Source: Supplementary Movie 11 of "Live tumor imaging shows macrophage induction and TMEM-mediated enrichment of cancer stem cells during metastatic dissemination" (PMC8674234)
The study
The authors image mammary tumours in living, anaesthetised mice by multiphoton microscopy, using a fluorescent reporter of the cancer stem cell state, and ask how tumour cells behave in their surroundings, including near macrophages.

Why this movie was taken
It follows an individual tumour cell in a tissue containing macrophages. Human MDA-MB-231 breast cancer cells grow in the mouse mammary fat pad. All tumour cells carry tdTomato (red, volume marker) and the SORE6>GFP reporter (green; a destabilised GFP switched on by SOX2/OCT4 or related factors). Host macrophages express CFP (MacBlue mice), presumably the cyan cells; blue is probably second harmonic signal from matrix fibres, but the colours are not labelled. Columns are five optical planes 5 µm apart (Z = -10 to +10 µm). The top row includes red; the bottom row shows the same planes without it. The dashed line outlines the followed tumour cell. The printed clock runs from 00:00:00 to 01:37:30 (apparently h:min:s). No scale bar is visible.

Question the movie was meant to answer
Does reporter signal in the outlined tumour cell change over time, and does this bear any relation to nearby macrophages?

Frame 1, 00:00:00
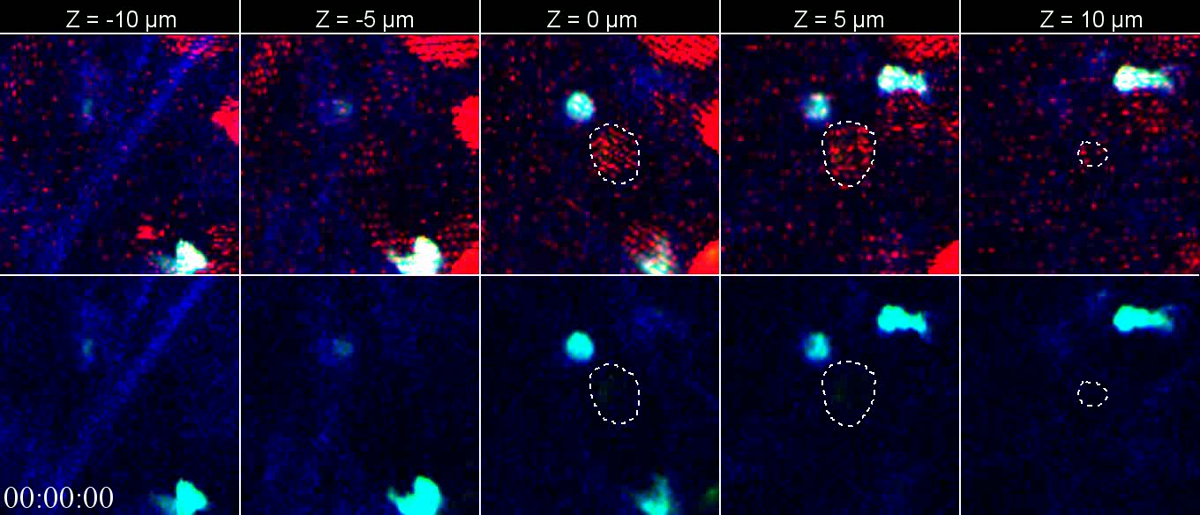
This is a living mammary tumour in which human cancer cells share collagen-rich stroma with mouse macrophages, and the experiment asks whether a tumour cell's stem-like programme can change while macrophages are nearby. SOX2, OCT4 or related factors drive the SORE6 promoter. Because its GFP is destabilised, the signal reflects the recent balance of synthesis and degradation, although transcription, translation and fluorophore maturation delay any rise.

At the start the outlined cell appears to be in a reporter-low state: GFP is at most a trace above background in the 0 and +5 µm planes. The cell does carry tdTomato there, so the missing GFP is not simply a missing cell, but it is much dimmer than the neighbouring tumour cells, probably reflecting uneven expression. It is compact and rounded, with little of its volume reaching +10 µm.

A rounded CFP-bearing cell, presumably a macrophage, lies very close to it in the same planes, near enough for contact or short-range signalling, though neither is demonstrated. Two others, one elongated and one irregular, lie farther off, and their very strong signal seems to spill into other channels, so GFP must be judged inside the outline. Straight fibres, probably collagen, run beneath at −10 µm.

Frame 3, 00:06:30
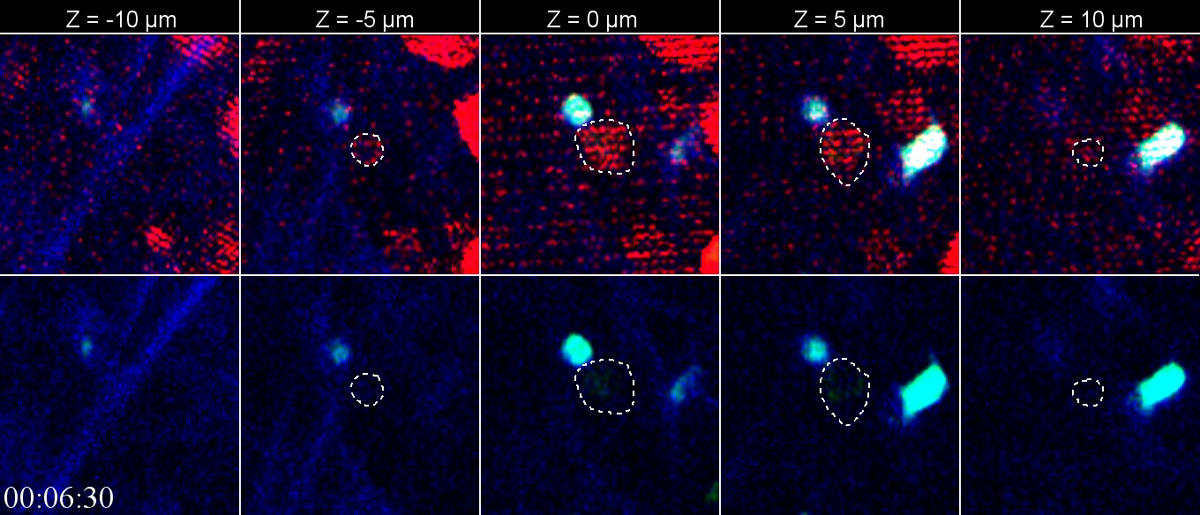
The mobile macrophages patrol quickly while the round one beside the outlined cell stays put, so the tumour cell's CFP-bearing neighbourhood changes within minutes. The elongated macrophage, if it is the same cell throughout, first bunches up and extends a thin process, then its body appears in that direction, level with the tumour cell but still separated from it. It covers roughly a tumour-cell width in 6.5 minutes, suggesting amoeboid, actomyosin-driven crawling; CFP in MacBlue mice also marks monocytes, so it could be one. The irregular cell lengthens and shifts, then leaves the imaged volume.

The tumour cell deforms modestly, reaching −5 µm and closing the small gap to the round macrophage at 0 µm. They now appear to abut, although 5 µm sampling cannot prove membrane contact.

SORE6 GFP remains barely above background. The slight speckling is no clear induction, and contact only minutes old could hardly have produced new mature GFP yet.

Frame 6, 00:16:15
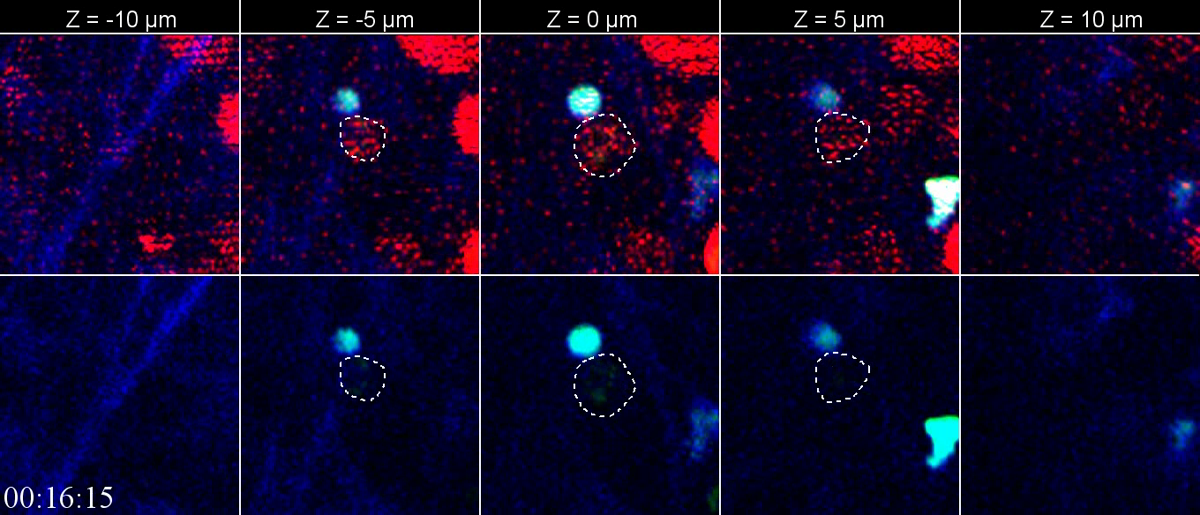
The round macrophage keeps its place beside the outlined tumour cell for about ten more minutes, while motile CFP-bearing cells come and go. This looks like a lasting pairing set against brief patrols. The elongated macrophage bends, puts a broad process to one side, then leaves its spot beside the tumour cell by 13:00. A CFP-bearing cell at the edge of the field then, and another at a different place by 16:15, could be the same cell turning or separate cells; gaps of about three minutes cannot tell.

The tumour cell withdraws from +10 µm and occupies more of −5 µm. Its companion loses its small extension at −10 µm and becomes rounder. The collagen pattern at −10 µm persists, which suggests local shape change, perhaps cortical actomyosin remodelling. The large neighbouring tumour cells also begin to look larger in the deeper planes, though, so part of the tumour cell's apparent deepening may be shared by the field or reflect clearer imaging.

SORE6 GFP remains a few weak, fluctuating specks, mainly at 0 µm. Sustained proximity has not yet produced detectable induction, which leaves open a response still in its delay.

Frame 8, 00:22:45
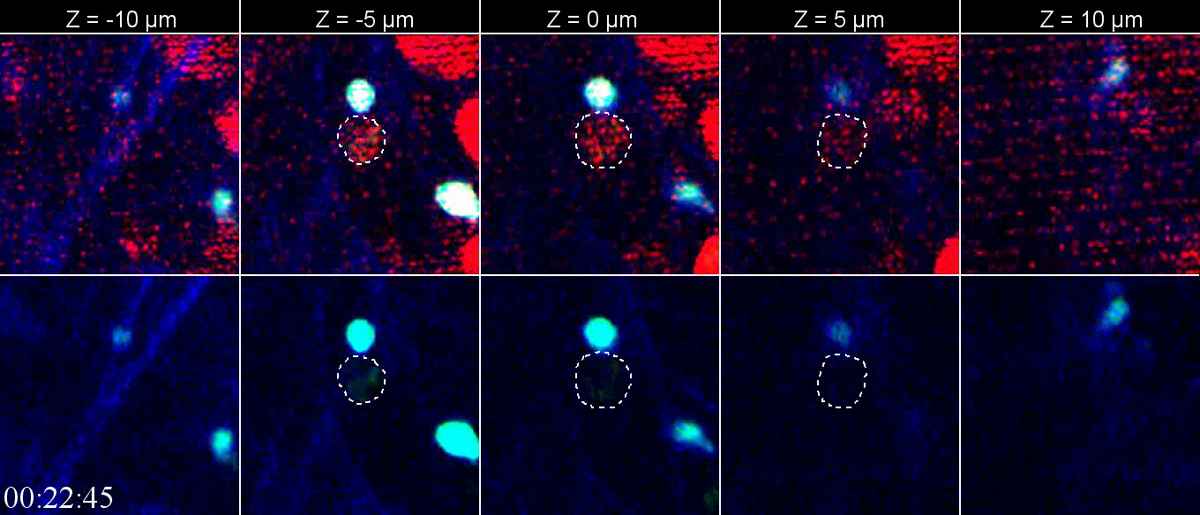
The outlined tumour cell keeps its paired macrophage while a roaming CFP-bearing cell moves through depth. At 19:30 the companion briefly puts out a blunt corner on the side away from the tumour cell and abuts the outline at 0 µm. By 22:45 it has rounded up again and become as bright at −5 as at 0 µm, with a trace at −10 µm. It is probably probing and settling deeper without leaving. The roaming cell, if it is one individual, goes from angular and lobed at +5 µm to a smooth oval at −5 µm with a tapered tail at 0 µm. That is roughly 10 µm in 6.5 minutes, as expected of amoeboid crawling with a retracting rear. Another CFP-bearing cell appears at +10 µm.

SORE6 GFP now shows as a faint patch at −5 µm, after a small speck there at 19:30, but stays near background. Because tdTomato also weakens at +5 µm, the cell may have sunk slightly, so this is at most a hint of rising reporter.

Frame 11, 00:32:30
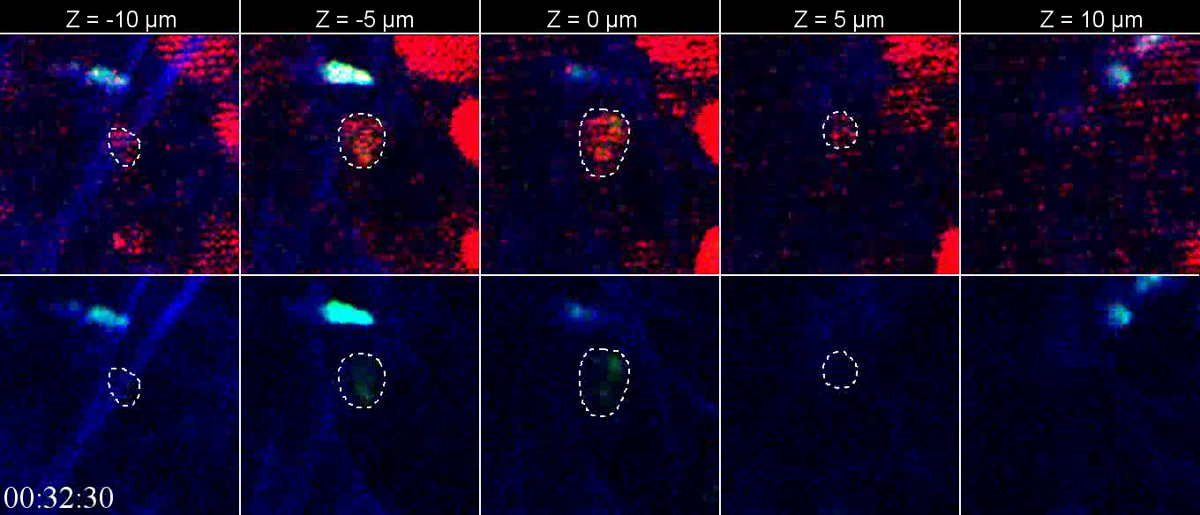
The paired macrophage ends its roughly half-hour association just after the tumour cell's SORE6 signal begins to emerge. It tilts and becomes oval at 29:15 while still abutting the outline at 0 µm. By 32:30 a flattened CFP-bearing cell, probably the same one, lies deeper at −5 and −10 µm with a clear gap of about half a tumour-cell width. My earlier idea that it was settling without leaving therefore did not hold; the rounded cell has probably polarised and begun crawling. The roaming cell only passes by, nearing the tumour cell at 26:00 and gone by 29:15.

The tumour cell elongates at 0 µm, enters −10 µm and shrinks at +5 µm, so more of it lies in the deeper planes. At 29:15, with the macrophage still alongside, its clearest GFP patch at −5 µm sits in the half away from that macrophage, where CFP spill should be least. By 32:30 patches at 0 µm are brighter too. This suggests early reporter accumulation that preceded the separation, though still weak, and the depth change could contribute. Given the maturation delay, any trigger probably came earlier still; whether it came from the macrophage remains unproven.

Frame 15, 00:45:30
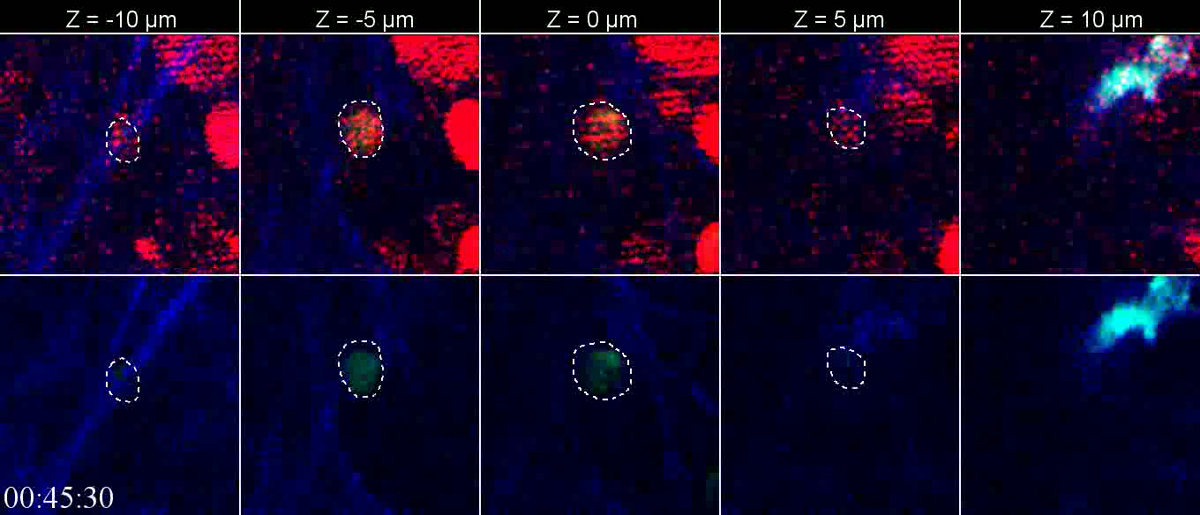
The outlined tumour cell now accumulates SORE6-driven GFP while no CFP-bearing cell touches it in the imaged planes, so its reporter output appears to continue after its companion has gone. The signal is weak at 35:45, then strengthens from 39:00, changing from patches to a diffuse fill at −5 and 0 µm by 45:30. With no bright CFP-bearing cell beside it in those planes, spill is an unlikely source. The large neighbouring tumour cells stay GFP-dark, so a field-wide change in detection does not explain it either. A destabilised GFP that rises must be made and matured faster than it is degraded, probably from transcription begun during the earlier pairing, though the movie cannot say the macrophage caused it. The tumour cell rounds up from its elongated shape without a clear loss of sectional area, so compaction is not an obvious source of the gain. Macrophages without CFP could still be nearby: in another MacBlue tumour model only about a tenth of tumour macrophages carried it [PMC4138162].

The former companion, if correctly followed, crawls away at −10 µm, stretched out at 39:00 and gone by 45:30, confirming its departure. Other CFP-bearing cells keep patrolling: one skirts the field edge at 39:00–42:15, and a large, lobed one spreads into +10 µm by 45:30, above and to one side of the tumour cell.

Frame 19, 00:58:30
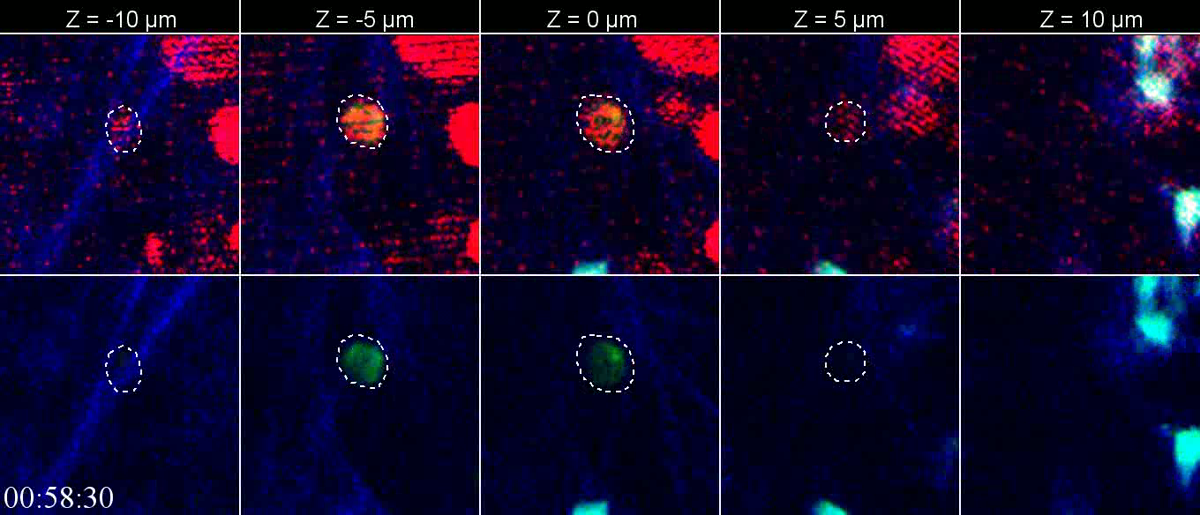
The outlined tumour cell keeps building up SORE6-driven GFP about 26 minutes after its companion left, so the rise does not need a visible CFP-bearing cell to remain beside it. GFP grows clearly to 52:00, then only slightly to 58:30. Throughout, the −5 µm section is the brighter, while at 0 µm GFP stays concentrated in a bright spot in a dimmer cell, with no clear overall loss there. Uneven filling of this kind may reflect where the nucleus and thicker cytoplasm lie. tdTomato also looks somewhat stronger, so better imaging could add to the gain, but GFP rises faster than tdTomato and the large neighbouring tumour cells remain GFP-dark. Maturation of GFP already made may contribute alongside continued transcription; the movie cannot separate them.

CFP-bearing cells stay away from the outline. The lobed one at +10 µm, which overlies a large GFP-dark tumour cell, pulls its broad front into a compact body that keeps long processes, suggesting surveillance in place rather than crawling. Others appear intermittently at the field's edges, including one that enters at +10 µm by 55:15 and then becomes compact with a tapered tail.

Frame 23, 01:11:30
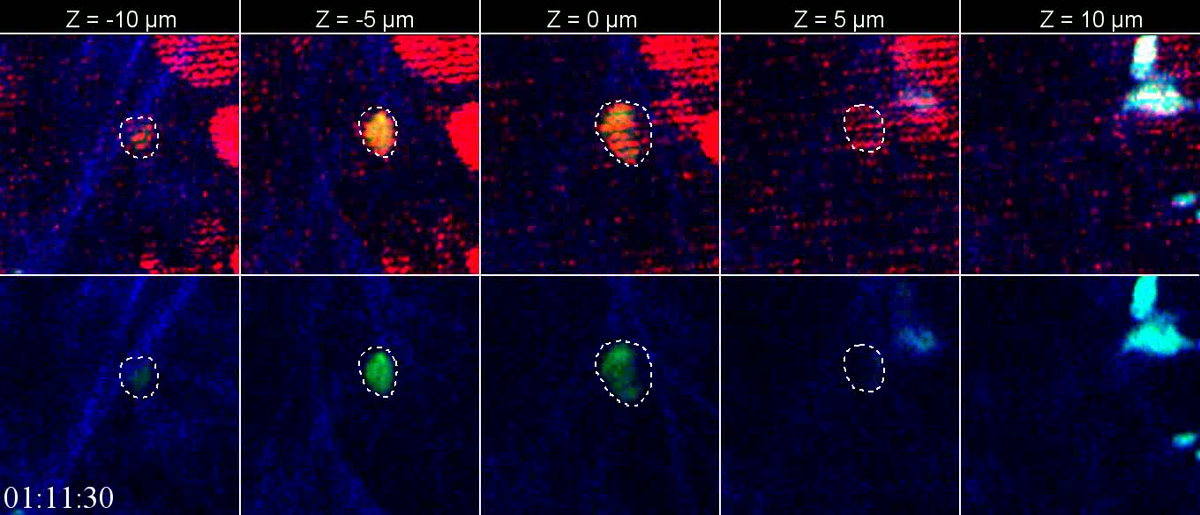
The outlined tumour cell keeps increasing its SORE6-driven GFP nearly 40 minutes after its companion left, which favours continued reporter production, with late maturation possibly contributing. GFP holds fairly steady to 01:05:00, then brightens at both −5 and 0 µm by 01:08:15, with a trace at −10 µm, and gains further at −5 µm by 01:11:30. The cell also narrows strongly at −5 µm and shifts slightly toward the large tumour cells while these and the collagen keep their positions, probably through cortical contraction. That compaction could concentrate both fluorophores, but GFP added up over the cell also rises, and it gains on tdTomato, so a real rise is likely.

No CFP-bearing cell touches the outline. The lobed one at +10 µm arches, then resolves into an elongated body and a spreading one, so it may have been two abutting macrophages rather than the single cell I described. The spreading body reaches faintly into +5 µm, closer but still separate. Meanwhile a small round cell passes through at +10 µm, and the compact edge cell largely withdraws.

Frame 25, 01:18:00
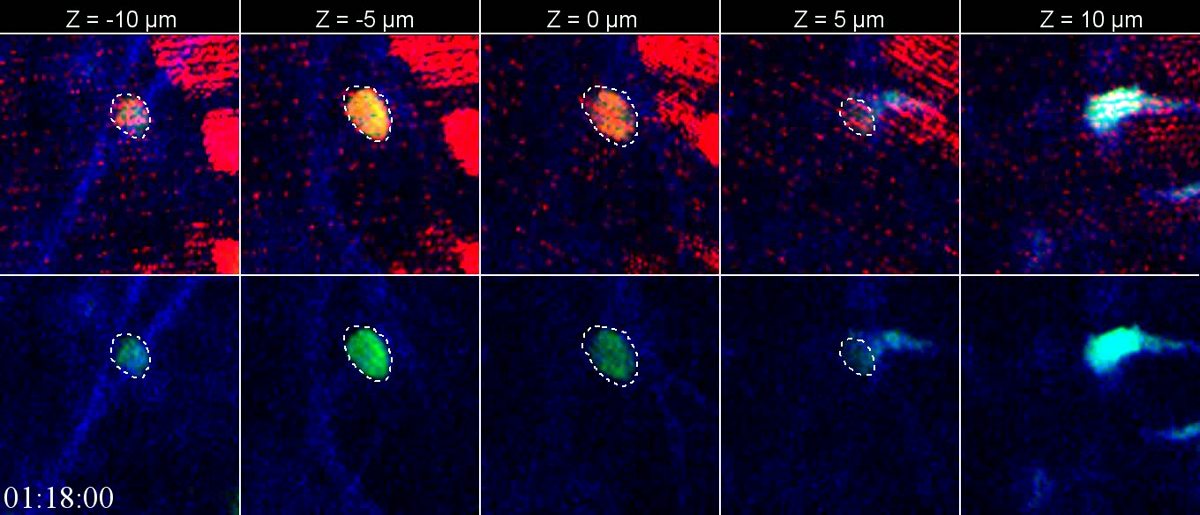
A CFP-bearing macrophage now approaches the outlined tumour cell, whose SORE6-driven GFP was already rising, so this encounter cannot have started the rise. By 01:14:45 the spreading macrophage extends toward the tumour cell. By 01:18:00 it has a broad front and trailing tail, typical of crawling. The front lies above the tumour cell at +10 µm, while a process abuts the outline at +5 µm; contact is possible but unproven. The neighbouring elongated body disappears by 01:14:45, either departing or merging into this shape, so my two-cell reading is again uncertain.

This interval brings the movie's steepest gain: GFP added up over the cell nearly doubles in 6.5 minutes, outpacing tdTomato, while the large neighbouring tumour cells stay GFP-dark. Newly triggered transcription could hardly act so fast, so maturation of GFP already made, and reshaping that brings more cell into the sampled planes, probably contribute. The cell widens at −5 µm without dimming and shifts a fraction of its length away from the nearest large tumour cell, probably by cortical reshaping. GFP also appears strongly at −10 µm, where tdTomato strengthens with it, so the tumour cell itself supplies much of that signal. The weak tint at +5 µm may be CFP spill, so −5 and 0 µm remain the safest measures.

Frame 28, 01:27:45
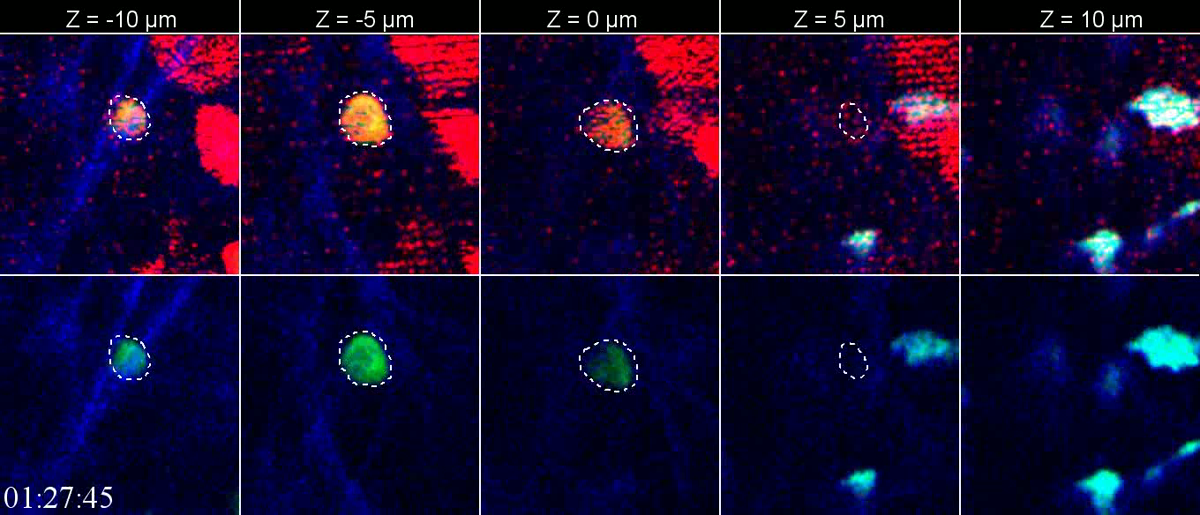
The visiting macrophage backs away after a brief approach, while the outlined tumour cell holds its SORE6-driven GFP, so this encounter brings no visible change in the reporter. By 01:21:15 the macrophage's front at +10 µm has begun to pull back. It then stretches away from the tumour cell and by 01:27:45 has gathered into a ruffled body off to one side, its +5 µm process clear of the outline by about half a tumour-cell width. It probably repolarised, assembling a new front at its former rear. A round CFP-bearing cell appears only at 01:21:15, and another enters at +10 µm and reaches +5 µm, both far from the outline.

The tumour cell rounds up at −5 µm. tdTomato weakens to near background at +5 µm and strengthens at −10 µm, so more of the cell now lies in the deeper planes. The largest neighbouring tumour cell shifts its signal the same way, more slightly, so part of this may be tissue or focus movement rather than the cell sinking. GFP follows the pattern, dimming at 0 µm by 01:27:45 while staying nearly steady at −5 µm and, added up over the cell, overall. This is better read as redistribution through depth than loss of reporter; synthesis may now roughly balance degradation, though ten minutes is too short to establish a plateau.

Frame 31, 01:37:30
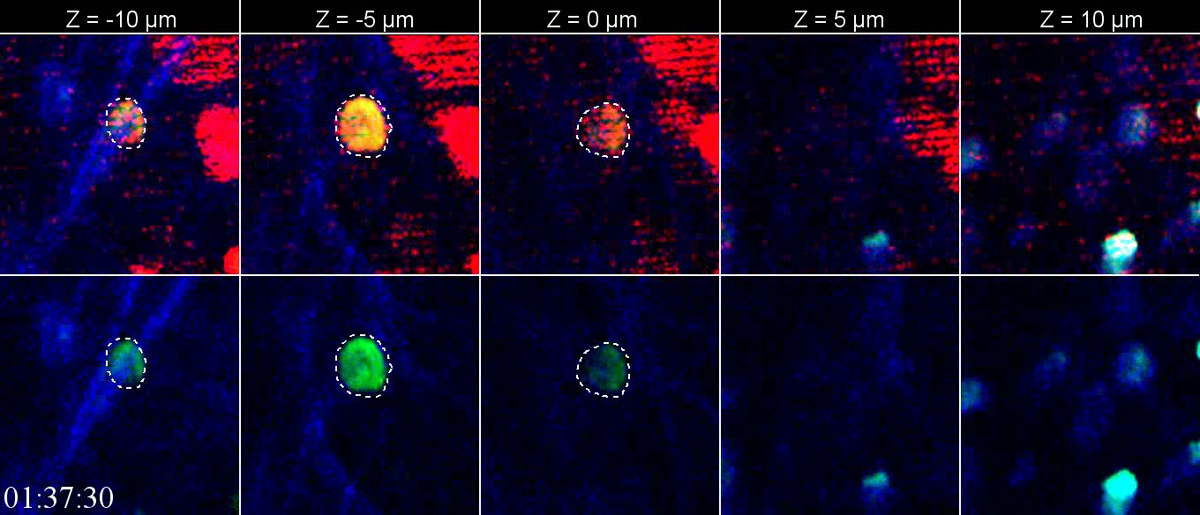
The outlined tumour cell ends the movie reporter-positive, with SORE6-driven GFP maintained about 65 minutes after its companion left and no bright CFP-bearing cell beside it. GFP strengthens modestly at −5 µm and stays weak at 0 µm, while the cell loses its last +5 µm profile. tdTomato rises alongside over most of this interval, and GFP relative to tdTomato only returns to its 01:18:00 level. The fast accumulation has therefore slowed or stopped over the last twenty minutes, which fits my suggestion that synthesis now roughly balances degradation, although a slow further gain is possible.

The visiting macrophage continues its retreat, leaving only a rounded part at the field edge by 01:34:15 and almost nothing by 01:37:30. Another retracts its long process and rounds up before largely leaving view, while a third becomes compact at +10 µm. Fainter rounded bodies there may be dim or out-of-plane CFP-bearing cells.

Overall, one cell moved from near-background to clear GFP after prolonged macrophage proximity, while the large tumour cells nearby stayed GFP-dark. That shows the change belongs to this cell and not to the imaging. The order fits a macrophage-triggered stem-like programme, but one responding cell cannot exclude spontaneous induction or other cues, and macrophages lacking CFP would go unseen.

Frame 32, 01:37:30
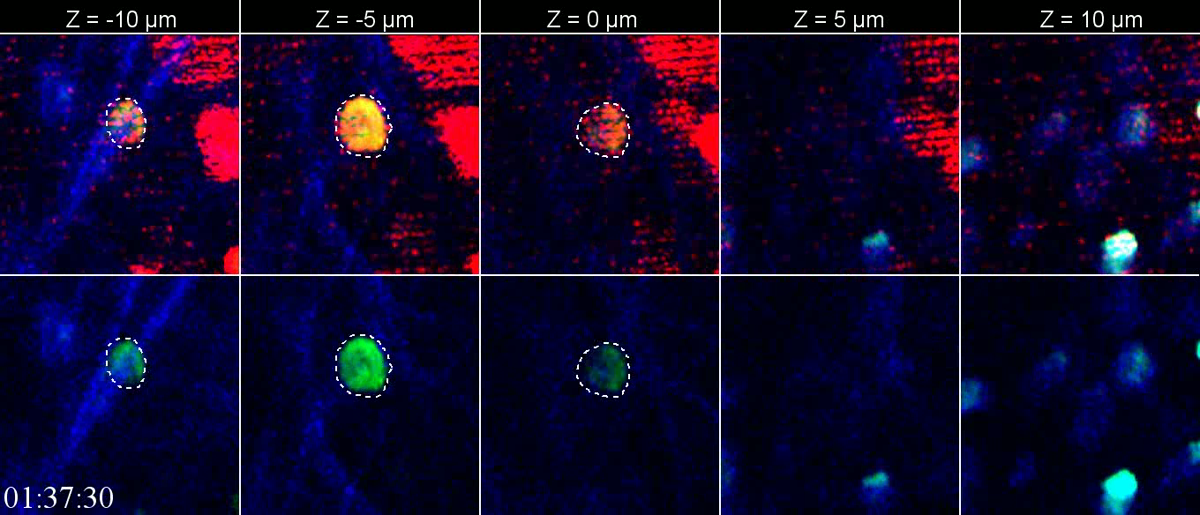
The system does not advance here: the clock stays at 01:37:30, and the outlined tumour cell, its SORE6-driven GFP and the surrounding CFP-bearing cells are all unchanged. This is the same time point held on screen, so it is not evidence that the reporter has reached a plateau.

The tumour cell's final state is therefore the one already described, with GFP clearest at −5 µm, weaker at −10 and 0 µm, and no bright macrophage at its border. Whether the stem-like programme would persist or the destabilised GFP would decay once transcription stopped lies beyond this recording.

